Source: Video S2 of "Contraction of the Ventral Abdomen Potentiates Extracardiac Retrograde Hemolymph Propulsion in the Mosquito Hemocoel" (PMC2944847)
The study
The authors film living adult female Anopheles gambiae, 4 days old, restrained with pins. Hemolymph (insect blood) is pumped by a dorsal heart, whose contraction waves alternate between anterograde (toward the head) and retrograde (toward the posterior). The ventral abdomen also contracts periodically, and the authors test whether this affects hemolymph movement outside the heart.

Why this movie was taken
To show flow in the lateral abdominal body cavity during different states of heart and abdominal activity. No mutant or drug is used. Bright spots are 2 µm fluorescent microspheres injected into the thorax, which travel with the hemolymph; they report flow, not cells. Greyscale stereomicroscope side view: anterior left, posterior right, dorsal up. The movie opens with a title card saying it plays in real time; lateral recordings averaged 43 frames per second. No clock is visible in the two frames checked. Scale bar 0.2 mm.

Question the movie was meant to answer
In which direction and how quickly do microspheres move through the lateral abdomen outside the heart, and does this differ with heart direction or abdominal contraction?

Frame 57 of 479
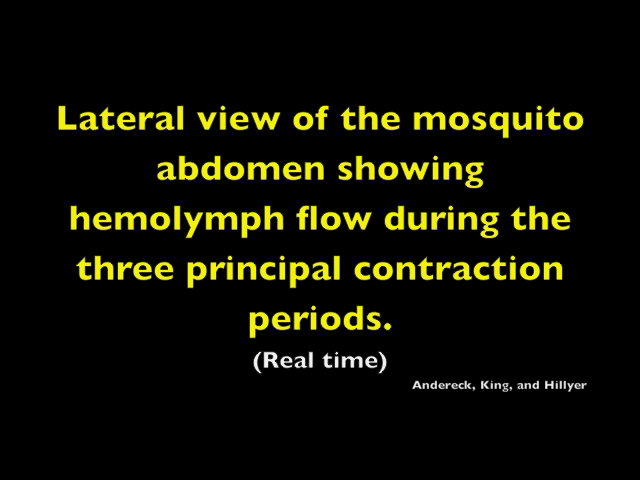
The mosquito has an open circulation: one muscular dorsal vessel, the heart in the abdomen and the aorta in the thorax, pumps hemolymph that otherwise bathes the organs directly in the body cavity, the hemocoel. In mosquitoes generally, anterograde contraction waves draw hemolymph from the abdominal cavity through paired valves (ostia) and release it in the head. Retrograde waves take it in near the thorax-abdomen junction and expel it at the posterior tip. Because volume is conserved, hemolymph outside the heart should return the opposite way: rearward during anterograde pumping, forward during retrograde pumping. The ventral abdominal wall may be a second pump, since shortening or narrowing the abdomen would squeeze the hemocoel and drive bulk flow without valves or a vessel.

The experiment tests these ideas with injected microspheres, passive tracers whose direction and speed in the lateral abdomen report local flow. The title card promises "three principal contraction periods", probably anterograde heartbeat, retrograde heartbeat and ventral abdominal contraction. It also states real time, so bead speeds should be physiological.

The animal is not yet in view, so the heart's direction, the abdominal wall's activity and the hemolymph's movement are all still unknown.

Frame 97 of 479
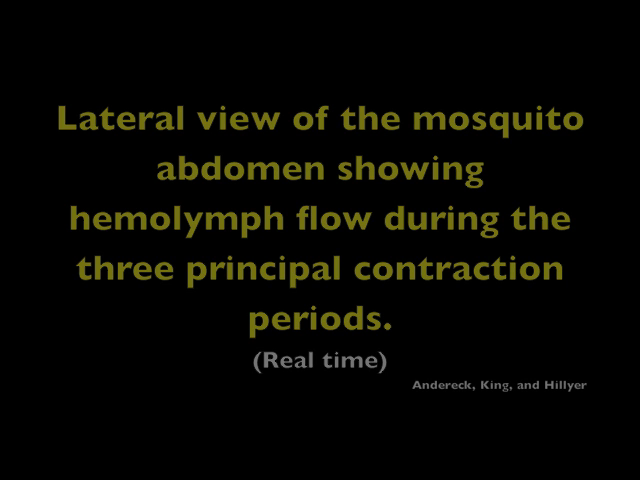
The mosquito is still not in view: only the title card is fading out, so this interval says nothing about the heart, the abdominal wall or the hemolymph, and the predictions stand untested.

When the abdomen appears, the two proposed pumps should be separable by how the microspheres move. If the heart alone drives extracardiac flow, beads in the lateral hemocoel should drift opposite to the heart's contraction wave, probably slowly, because the cavity is far wider than the vessel and the same volume spreads over a larger cross-section. If the ventral abdominal wall also pumps, many beads should surge together in time with visible wall movement. Beads that merely shift with the wall and return would instead indicate tissue displacement, or back-and-forth sloshing without net transport.

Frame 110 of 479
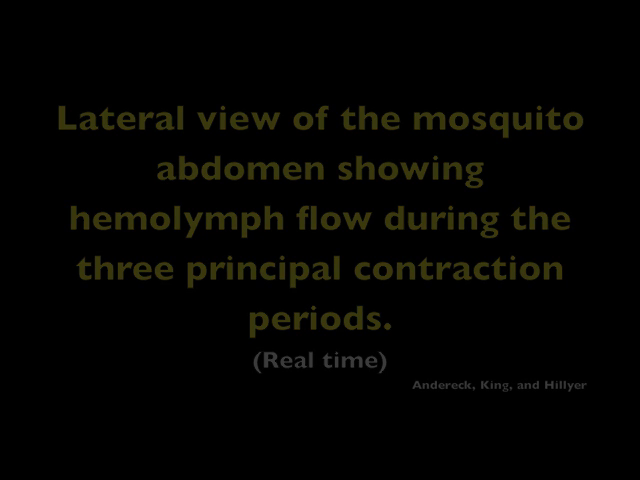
The mosquito has still not appeared: the title card only dims further, so neither the heart, the abdominal wall nor the hemolymph can be judged, and the earlier predictions remain untested.

One limit on the coming evidence is worth setting now. In a side view, the dorsal heart lies at the upper edge of the abdomen, so beads there may be travelling inside the vessel, while beads lower down, between the body wall and the gut, should report return flow in the hemocoel. A bead's height in the abdomen will therefore matter as much as its direction. Beads that never move probably are not in the free stream at all. In mosquitoes generally, injected particles are often engulfed by hemocytes attached to tissue, especially around the ostia, so stationary spots would not by themselves mean that hemolymph has stopped.

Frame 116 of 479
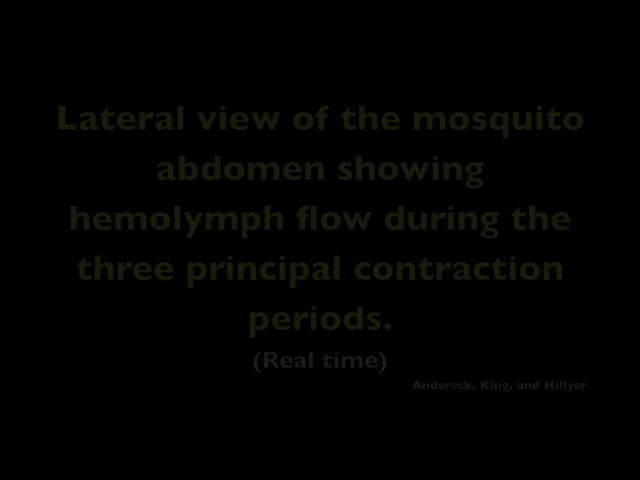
The mosquito is still hidden behind the last of the fading title card, so this interval shows nothing of the heart, the abdominal wall or the hemolymph, and every prediction about flow direction and speed remains open.

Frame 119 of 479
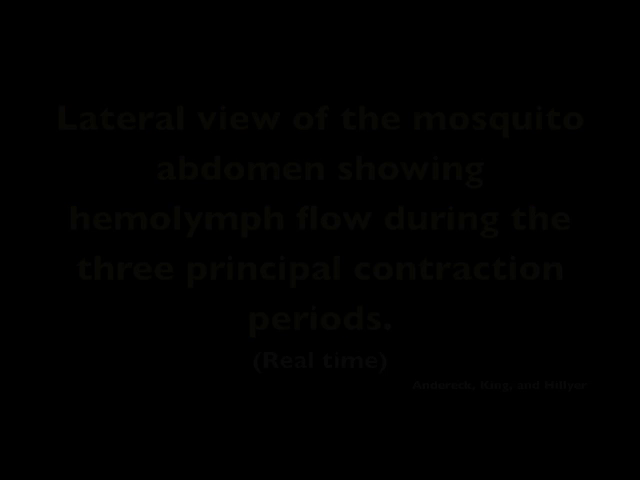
The mosquito is still not in view, because only the nearly extinguished title card remains. This interval therefore gives no evidence about the heart, the abdominal wall or the hemolymph. No microsphere has been seen yet, so the direction and speed of extracardiac flow, and any dependence on heart direction or abdominal contraction, remain untested.

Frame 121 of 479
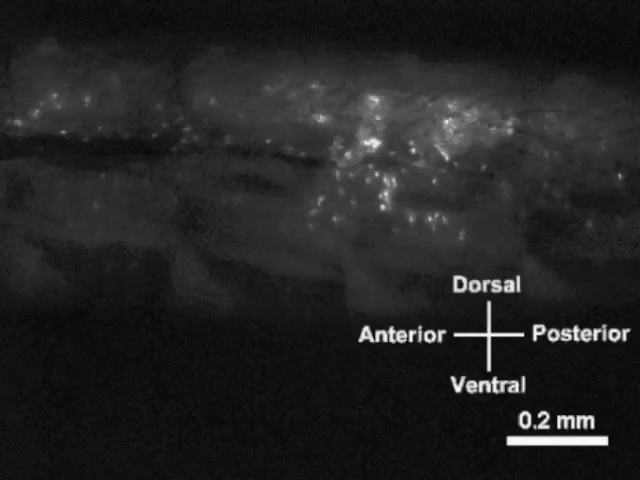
Hemolymph has already carried microspheres from the thoracic injection site into the abdomen, the first direct evidence here that the thoracic and abdominal hemocoels are connected. The abdomen is now in side view, with repeated pale ventral patches probably reflecting its segments, and beads are scattered from near the dorsal side to mid-flank. Many therefore lie well below the heart's expected position, where they can report extracardiac flow.

The beads are unevenly distributed: dense, bright clusters occupy the upper and middle flank of one segment, while single spots dot the dorsal flank further forward and few lie ventrally. The clusters may be beads held by hemocytes or tissue, or trapped in slow-moving pockets, whereas isolated spots are better candidates for free tracers. A short oblique streak could be a moving bead or several in a row.

With only one view of the animal, flow direction, speed, heartbeat direction and abdominal contraction cannot yet be determined.

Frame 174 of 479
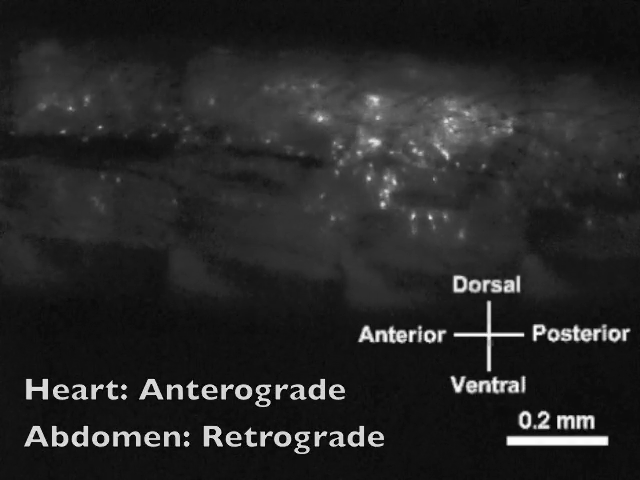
Hemolymph outside the heart runs mainly toward the rear while, according to the caption, the heart pumps toward the head and the abdomen contracts rearward. The heart takes hemolymph forward, the cavity returns it, and a rearward wall wave pushes the same way. This corrects my first note, since the three "periods" seem to be combinations of heart and abdominal states.

The ventral wall really contracts. One contraction is ending as the animal appears, and another, about 35 frames later (roughly 1.1 s if the file plays at 30 frames per second), moves the pale segmental patches ventrally by some 15-20 µm. It reaches each segment slightly later than the one in front, so it travels rearward.

Most mobile microspheres drift rearward between contractions. Near the peak of the second, those in each region stall or slip forward for a few frames, then resume. One bead leaving the main cluster moves rearward, recoils, and another then passes a stationary pair at about 200-300 µm/s. The dense clusters and the ventral row keep their places, shifting only a few micrometres with the wall, so they are probably held by tissue or hemocytes and show that the drifting beads are not simply moving with it.

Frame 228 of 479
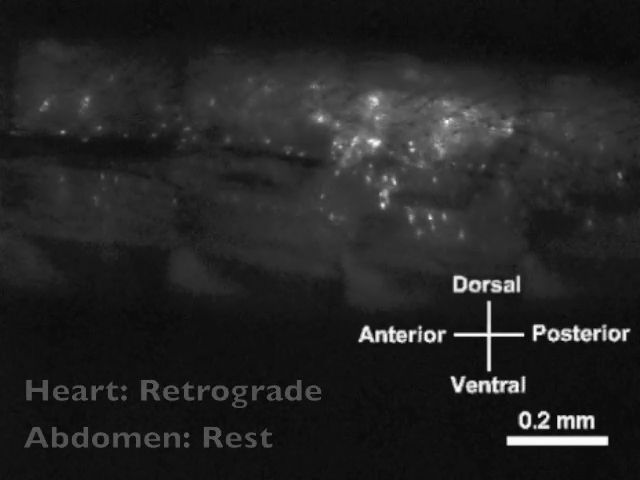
The heart has reversed and the abdominal wall has stopped pumping, according to the caption, and hemolymph outside the heart is just beginning to turn around. Before the change, one more wall contraction runs rearward along the segments. Mobile microspheres again slip forward briefly at its peak and then move rearward together. After it the ventral wall stays still, so the rest named in the caption is visible in the animal.

The flow does not reverse at once. Beads still move rearward as the new caption appears, and the mixture of directions becomes even some 5-15 frames later (a few tenths of a second). Behind the main cluster, a bead drifts rearward, slows and comes to a halt by the end of the interval. The lag may mean that the first retrograde beats take time to set the cavity moving, or that the caption marks the change only approximately, since the heart wave itself cannot be seen.

The dense flank clusters and the short ventral row stay put through the switch, which strengthens the view that most of those beads are held by tissue or hemocytes.

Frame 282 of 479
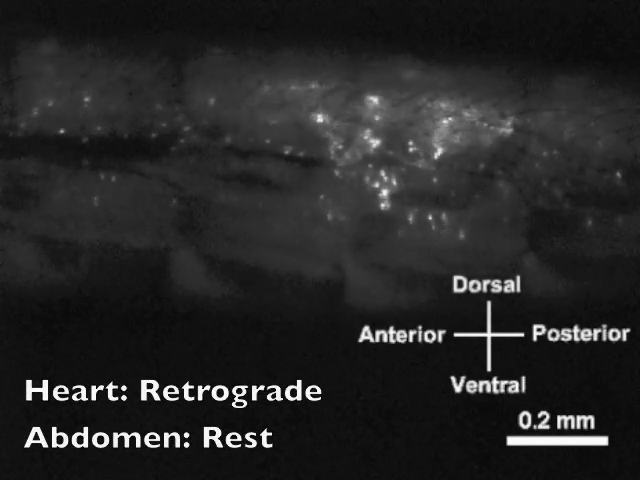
With the abdominal wall at rest, the retrograde heart now drives hemolymph forward through the lateral hemocoel, opposite to the heart's own wave. No wall contraction occurs, so it is not needed for this flow.

The clearest evidence is a microsphere behind the main cluster. It sets off slowly toward the head, speeds up, runs past the posterior cluster and a stationary pair, and merges into the main cluster. Its fastest stretch covers about 150 µm in 21 frames, or roughly 200 µm/s if the file plays at 30 frames per second. Other beads move the same way more slowly, at some tens of micrometres per second, including several on the anterior flank and in the lower mid-cluster. The stationary pair beside the fast bead rules out movement of the whole tissue as the cause.

The front of the main cluster first gains beads, then loses many late in the interval, which fits passage toward the head. The ventral row and the core of the bright groups remain, so those beads are probably trapped or attached. The heart wave is still not visible.

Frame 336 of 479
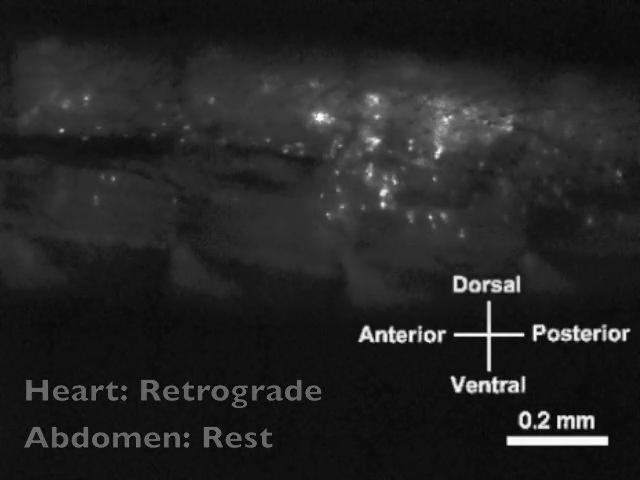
With the heart retrograde and the abdominal wall still, hemolymph keeps moving toward the head along the lateral hemocoel. Across the flank the large majority of moving microspheres travel forward. One leaves the front of the main cluster, joins the row along the upper margin of the dark mid-flank band and covers about 70 µm in 24 frames, nearly 100 µm/s at 30 frames per second. On the anterior flank one bead stays put while another lies some 40 µm forward and slightly ventral, so attached and free beads sit side by side.

Flow is uneven elsewhere. A bead in the main cluster drifts forward toward the foremost bright spot, and that spot enlarges fairly abruptly late in the interval, probably as beads collect there. The lower mid-cluster opens into a loose ring as several of its beads slide forward, the farthest by some 90 µm, so I was wrong to treat that whole group as fixed; many of its beads circulate slowly. The short ventral row remains anchored, which argues against movement of the whole tissue.

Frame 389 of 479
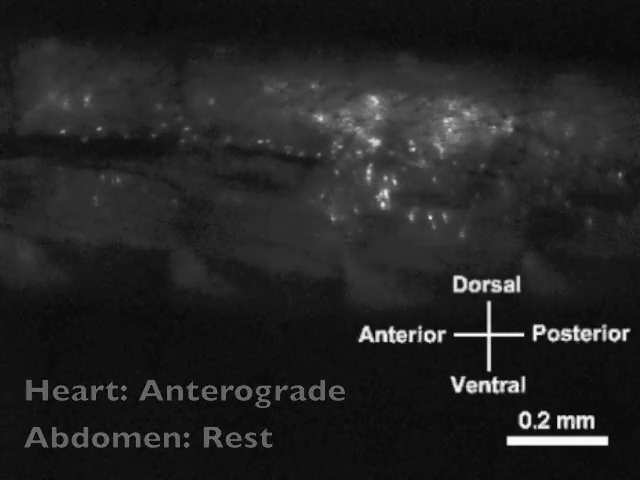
The heart has reversed to anterograde while the abdominal wall stays at rest, according to the caption, and hemolymph outside the heart reverses with it, from forward to rearward. One microsphere shows the whole turn: in the row ahead of the main cluster it runs toward the head, slows, halts as the caption changes and then moves rearward about 30 µm at some 40-50 µm/s (assuming 30 frames per second). Within about 10 frames of the change nearly every moving bead in the flank travels rearward.

The foremost bright spot of the main cluster sheds a bright group that slides steadily rearward and slightly ventrally, while the spot itself shrinks. The compact line of beads in the posterior cluster also breaks up into a diffuse patch. These groups were therefore probably beads gathered in slow pockets and loosened when the flow reversed, so I was wrong to call the brightest groups wholly trapped or attached.

The ventral wall makes no contraction here, and the ventral row keeps its place. Neither wall pumping nor tissue movement can explain the turn, so the heart's direction alone is enough to set the direction of this return flow.

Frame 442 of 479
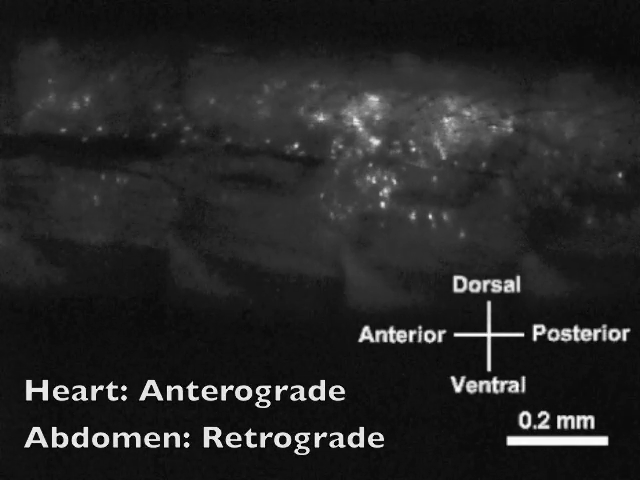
The abdominal wall has joined the anterograde heart, as the caption says, and its contractions are plainly visible. Two occur in this interval, about 31 frames apart (roughly 1 s at 30 frames per second). Each moves the pale segmental patches ventrally by some 15-20 µm and passes from front to rear, reaching the hindmost visible segment some 9-10 frames after the foremost.

Both pumps favour rearward flow, and microspheres do move rearward on balance, but the wall makes their progress jerky. Around each contraction peak, beads stall or slip forward for a few frames, first on the anterior flank and then further back, and between contractions they surge rearward. The bead that turned around in the mid-flank row advances about 45-50 µm in this way, nearly standing still at each contraction. The forward slip may be hemolymph displaced by the squeezed segment, but the wall also shifts attached beads by a few micrometres, so part of it could be tissue movement.

The short ventral row, close to the moving wall, otherwise holds its place, so these beads are probably attached.

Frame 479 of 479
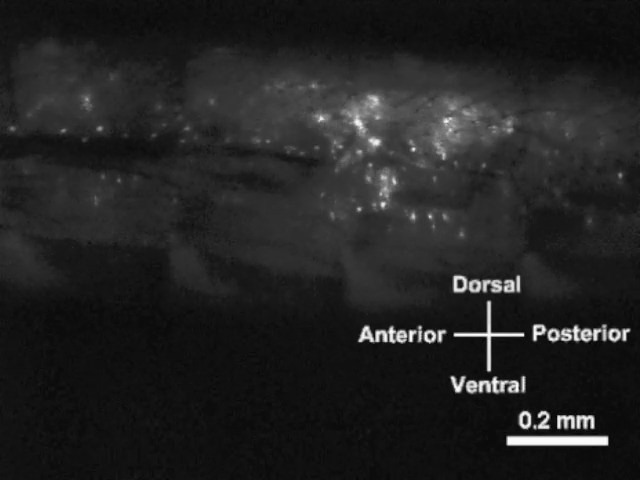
With the anterograde heart and rearward-contracting abdominal wall still named in the fading caption, hemolymph continues rearward through the lateral hemocoel in steps. One further wall contraction passes along the segments, about 33 frames after the last, so the wall beats at close to one contraction per second if the file plays at 30 frames per second. Mobile microspheres drift rearward before it, mostly stall or slip forward at its peak, and move rearward again as the wall relaxes.

The bead in the mid-flank row keeps advancing, by roughly 35-40 µm, and reaches the front of the main cluster; this accounts for the bright spot that leaves its place just ahead of the cluster. Further back, a bead between the main and posterior clusters moves rearward until the contraction, appears to recoil some 40 µm and then starts rearward again.

The lower mid-cluster gathers again into a tight vertical group. Because such groups tighten and loosen in several pump states, loosening alone was weaker evidence for flow reversal than I suggested earlier. The ventral row stays within a few micrometres of its place, so its beads are probably attached.

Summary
The mosquito's heart moves hemolymph through a vessel, and the open body cavity returns it the other way. The animal appears at frame 121, with microspheres already spread through the flank. Heart direction comes from captions, because no heart wave is visible, but the ventral wall's contractions can be seen. They travel rearward along the segments, peaking near frames 158, 193, 400, 431 and 466 (another is ending at 121), about one per second, and are absent from about 205 to 390, matching the captions. With an anterograde heart and contracting wall, beads moved rearward in surges. After the caption changed to retrograde heart and resting wall (about frame 211), they slowed, turned around by about 235 and then ran forward until about 355. When the heart returned to anterograde with the wall still resting (about 360), they turned rearward within about 10 frames. When the wall joined (from about 395), rearward flow continued but became jerky. The short ventral row stayed within a few micrometres throughout, probably attached.

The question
Direction is answered: flow outside the heart runs opposite to the heartbeat, forward during retrograde pumping and rearward during anterograde pumping, with or without wall contraction. Speed is partly answered. Assuming 30 frames per second, many beads that could be followed drift at some tens of micrometres per second; the fastest reached about 200-300 µm/s, with the contracting wall (frames 168-180) and also with a retrograde heart and resting wall (252-273). Beads followed during anterograde pumping at rest (360-395) moved at about 50 µm/s, but few were trackable in about a second. Whether the wall raises net speed is not settled: it imposes surges and stalls, and the one bead followed through both anterograde states did not advance faster on average once the wall joined. A test needs many beads tracked through more contractions at the full 43 frames per second.

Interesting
1. Flow in the cavity reverses with the heart, and does so faster at one switch than the other: within about 10 frames at 360, but over about 10-25 frames after 211. The heart may take longer to establish retrograde pumping, or the captions may be approximate. Reversal is very sure, the difference in lag uncertain; record the heart wave and beads together over many reversals.

2. Each wall contraction briefly stalls beads or pushes them forward, and this slip sweeps rearward with the wave. Hemolymph may escape forward from the squeezed segment and then be drawn rearward as it relaxes, or the tissue may carry the beads. The timing is fairly sure, the cause is not; compare free beads with attached beads beside them, in side and ventral views.

3. Beads concentrate in one segment's flank, and a ventral row never leaves. Local hemocytes, fat body or tracheae might hold or slow them, or the cuticle may simply be clearer there. In mosquitoes, sessile hemocytes are known along the abdominal wall (PMC3660217). The pattern is clear but its cause uncertain; a hemocyte stain and depth-resolved imaging of several animals would test it.

